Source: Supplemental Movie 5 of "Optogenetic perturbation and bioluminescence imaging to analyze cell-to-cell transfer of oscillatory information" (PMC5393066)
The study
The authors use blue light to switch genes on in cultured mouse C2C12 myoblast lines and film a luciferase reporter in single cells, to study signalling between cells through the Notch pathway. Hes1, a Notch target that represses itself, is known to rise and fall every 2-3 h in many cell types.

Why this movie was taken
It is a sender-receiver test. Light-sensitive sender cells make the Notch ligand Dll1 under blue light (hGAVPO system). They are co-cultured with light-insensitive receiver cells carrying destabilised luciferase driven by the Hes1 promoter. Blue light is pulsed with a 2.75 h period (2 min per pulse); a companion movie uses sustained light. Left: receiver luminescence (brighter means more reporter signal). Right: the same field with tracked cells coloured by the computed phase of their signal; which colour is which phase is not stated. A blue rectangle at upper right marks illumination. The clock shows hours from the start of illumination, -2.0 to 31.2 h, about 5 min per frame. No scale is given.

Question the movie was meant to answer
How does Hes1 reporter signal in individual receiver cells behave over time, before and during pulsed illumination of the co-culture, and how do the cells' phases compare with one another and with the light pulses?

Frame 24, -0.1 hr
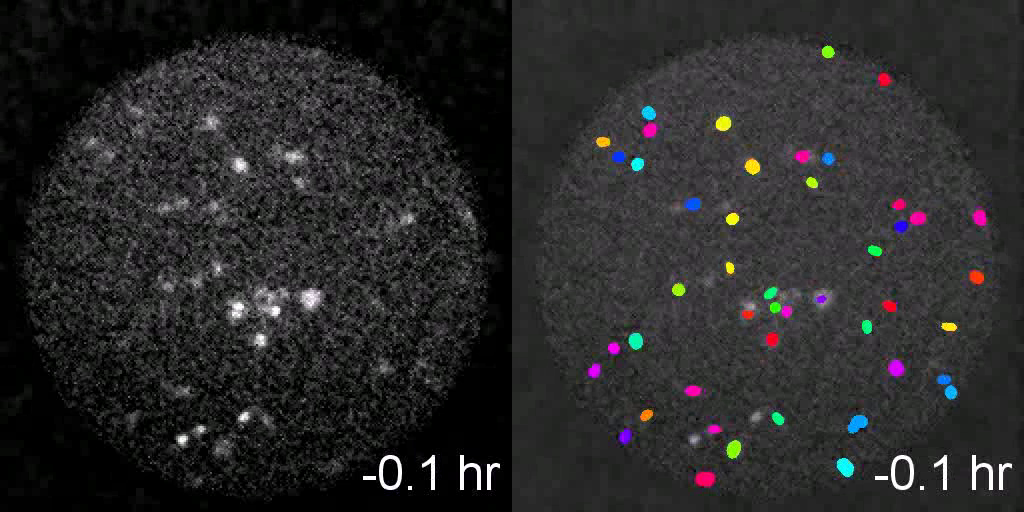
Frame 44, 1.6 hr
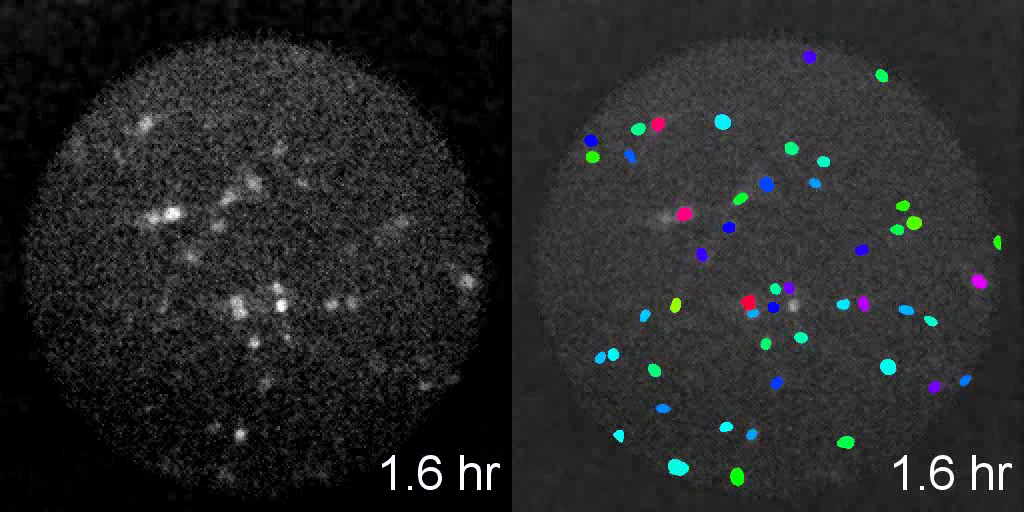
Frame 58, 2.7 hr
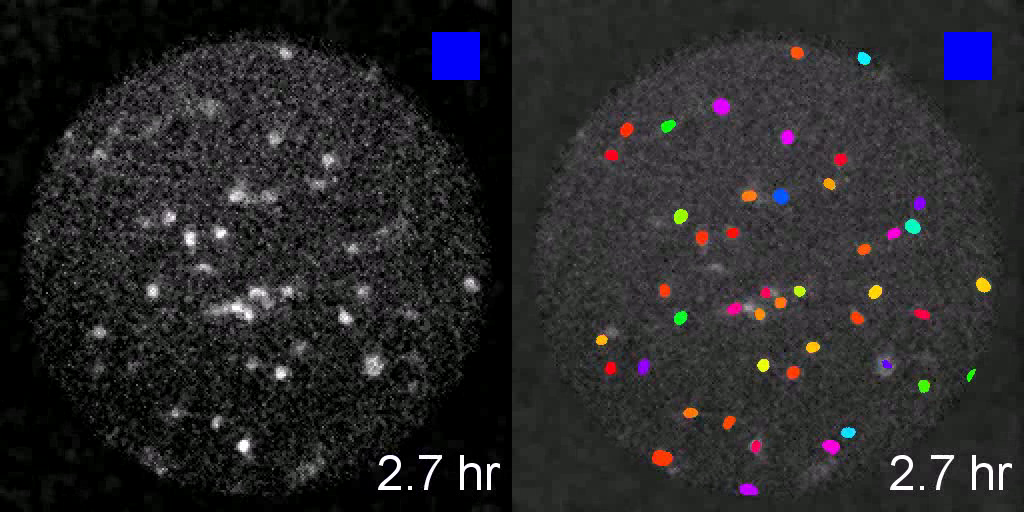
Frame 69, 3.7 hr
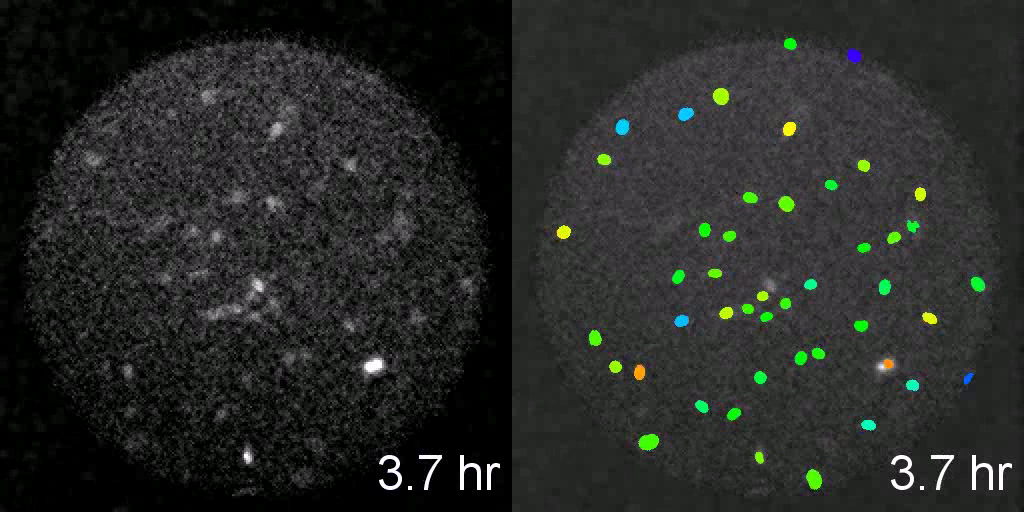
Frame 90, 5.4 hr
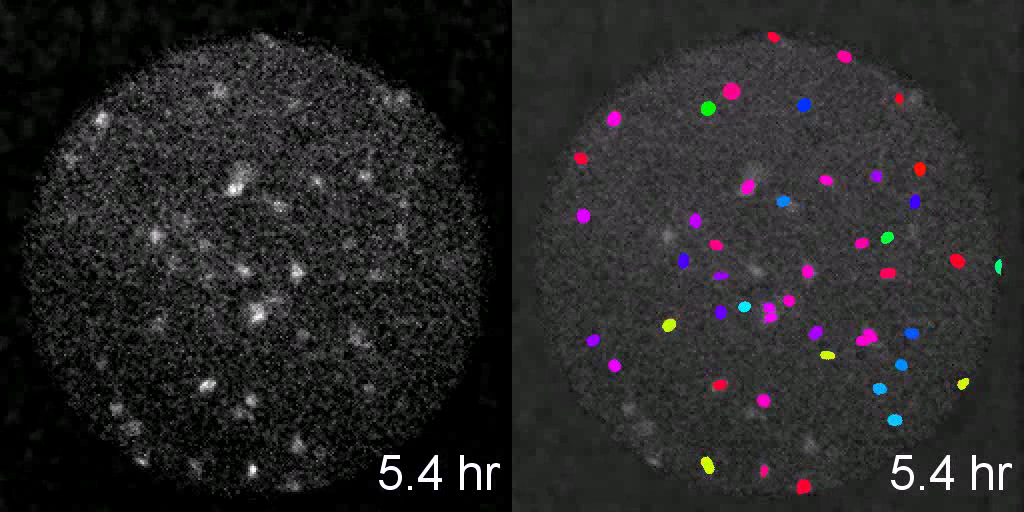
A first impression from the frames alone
Receivers enter the same declining phase within about 1 h of the first pulse, as they do after the second. At clock 0.8 h many receivers already share the computed phase sector that the majority occupies at 3.7 h, about one hour after the second pulse. The 1.6 h group also resembles the 4.6 h group, about 1.9 h after the second pulse. The order after a pulse is therefore decline, trough, rise, starting from pulse one. Similar declining or trough-side sectors are common about 1-1.5 h after several later pulses (12.2, 20.7, 23.1 h). The notes credit Dll1 with the rise after a two-hour lag and treat the early narrowing as a separate puzzle. One rule could cover both: a pulse, or something tied to it, quickly pushes receivers into a fall, and the later rise is recovery from Hes1 self-repression. Candidates are a direct blue-light or heat effect on transcription or on luciferase/luciferin, fast Notch signalling from ligand already present, or a phase calculation that uses later frames. The companion movie is reported to be aligned at light onset, which favours handling or calculation and keeps this uncertain.

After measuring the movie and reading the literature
Early colour agreement is mostly look-ahead in phase calculation
In this one movie the tight colour agreement an hour after the first light pulse comes mostly from a phase calculation that uses the later big rise; a modest majority of cells (31 of 44) does dim slightly then, for reasons the movie cannot settle.

Tests that would settle the question, receivers alone under light and a shifted first pulse, are not available in these movies. What follows concerns Movie 5, with 32 cells in the key test.

The reader saw receivers share "falling" colours within an hour of the first pulse and proposed that a pulse quickly pushes cells into a fall. The colours are there: hue alignment rises from 0.13-0.27 to 0.43 at 1 h, in the sectors seen more tightly (0.76) after pulse 2.

Raw cells show less. After pulse 1 the mean drifts from 53 to 42, then climbs to 86. Thirty-one of 44 cells fall at 0.25-1.25 h, against 18 of 41 before light and 40 of 43 after pulse 2. The fall has uncorrected P = 0.0085, but is not clearly below the pre-pulse level (p = 0.13) and lies mainly in the brightest third.

The phase method uses data up to about 1.67 h ahead. Replacing everything after 1.45 h by unsynchronised traces takes R from 0.29-0.59 to 0.15-0.19; unsynchronised cells followed by the real rise recreate 0.35-0.55. The same cut leaves 0.60-0.70 after pulse 2. So tightness is mostly look-ahead. The number of falling cells is not: 22-23 of 32 are in the falling half at 0.66-1.0 h, and 18-20 of 32 remain after the cut. A modest real majority was therefore dimming. Whether that is chance, a light-onset hump or a small light effect is untested.

Does a pulse quickly cause a fall? In 10 of 10 pulses from the third on, the mean keeps rising until 0.13-0.71 h after the pulse, and the fraction falling in the next hour declines from 93% to about half. In sustained light 40 of 47 cells fall at 3-4 h with no separate second pulse. With 5 h spacing the steep fall comes 2-3 h after a pulse. The later falls are most simply the end of the previous response, but one fixed period cannot prove it.

Against my reading: in Movie 4, 28 of 39 cells fall in the first half hour of light, with no earlier frames to compare; S8C still drifts down for 0.5-1 h after its later pulses; and the look-ahead surrogate runs 22-37 degrees later than the real cells. Movies 1 and 3 show no abrupt fall at 5 and 6 pulses, in cells of another design.

Fig 5F already plots the shallow dip. What is left is a caution about reading phase maps just before a large common response.

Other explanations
(a) Direct blue-light or heat effect on transcription or luciferase/luciferin. For: 31/44 falling; 28/39 falling in the first 0.5 h of Movie 4. Against: level not clearly below pre-pulse (p = 0.13); 13/40 falling in Movie 4 at 0.25-1.25 h despite continuing light; signal keeps rising past the pulse in 10 of 10 later pulses; no abrupt pulse-linked fall in Movies 1 and 3, though those cells respond to light and could hide it; PMT traces flat or near baseline for about 1 h after pulse 1, with other hardware and 30-60 s pulses. About 0.08.
(b) Fast Notch signalling from ligand already present. Against: ligand should raise Hes1; direct NICD induction gives a rise peaking at 77 min; Dll1 is barely visible at 0 h and seen at 1.0 h in S7C. About 0.01.
(c) Handling or medium change. For: some PMT traces decline for hours before light (S8B 2:1 and 1:1, S8C). Against: Movie 5's mean was rising before light. About 0.03.
(d) Chance or regression to the mean among bright cells: about half of the remaining probability for the small raw fall. For: confined to the brightest third, window chosen after seeing the data. Against: 31/44 is not a few cells.
(e) Small light-onset hump and its decay. For: spike at t = 0 in S8C and hump at 0-0.5 h in the Dll1 trace of Fig 6B. Against: raw rise at 0.1-0.5 h is not significant (p = 0.15). About 0.25 for the small fall.
These shares concern only the small raw fall.

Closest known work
Nearest: PMC5393066 (source, opened): plots the averaged trace with the dip and gives the phase method. Left as new: only the demonstration that the tight phases before the first rise in Movie 5 depend on later data; this is a caution about analysis, not a biological finding. PMC9981592 (opened, passages): conventional Hilbert phase is wrong for some modulated signals; same class of limitation, but not look-ahead from a response or moving-average detrend. PMC6946540 (opened, passages): blue light raises immediate early genes in rat neurons through the medium; different cells and direction. PMC5434474, PMC7806740 (abstracts) and PMC6751372, PMC4756664 (abstracts): Hilbert sensitivity or end distortion, and off-target blue-light effects. Search 33 returned no matching paper on ultradian detrending.

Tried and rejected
Truncation at 1.5 h with reflected ends (18 cells): R 0.10-0.14 at 0.8-1.3 h but 0.29 at 0.66 h and 0.47 at 0 h; rejected because end reflection distorts phase. Surrogate with an added common rise agreed on tightness, but its phase ran ahead of the cells. My earlier statement that the next pulse meets cells already past their peak was wrong for Movie 5 and is withdrawn: the mean peaks just after the pulse in 10 of 11 pulses. My earlier statement that S8C stays at its trough is also corrected to a continuing shallow decline. Script in a check stopped before its phase section; rerun in a check. Tracking is automatic from coloured dots (143 fragments), so counts vary by window; the splice uses 32 cells with good coverage, about 70% of those visible.

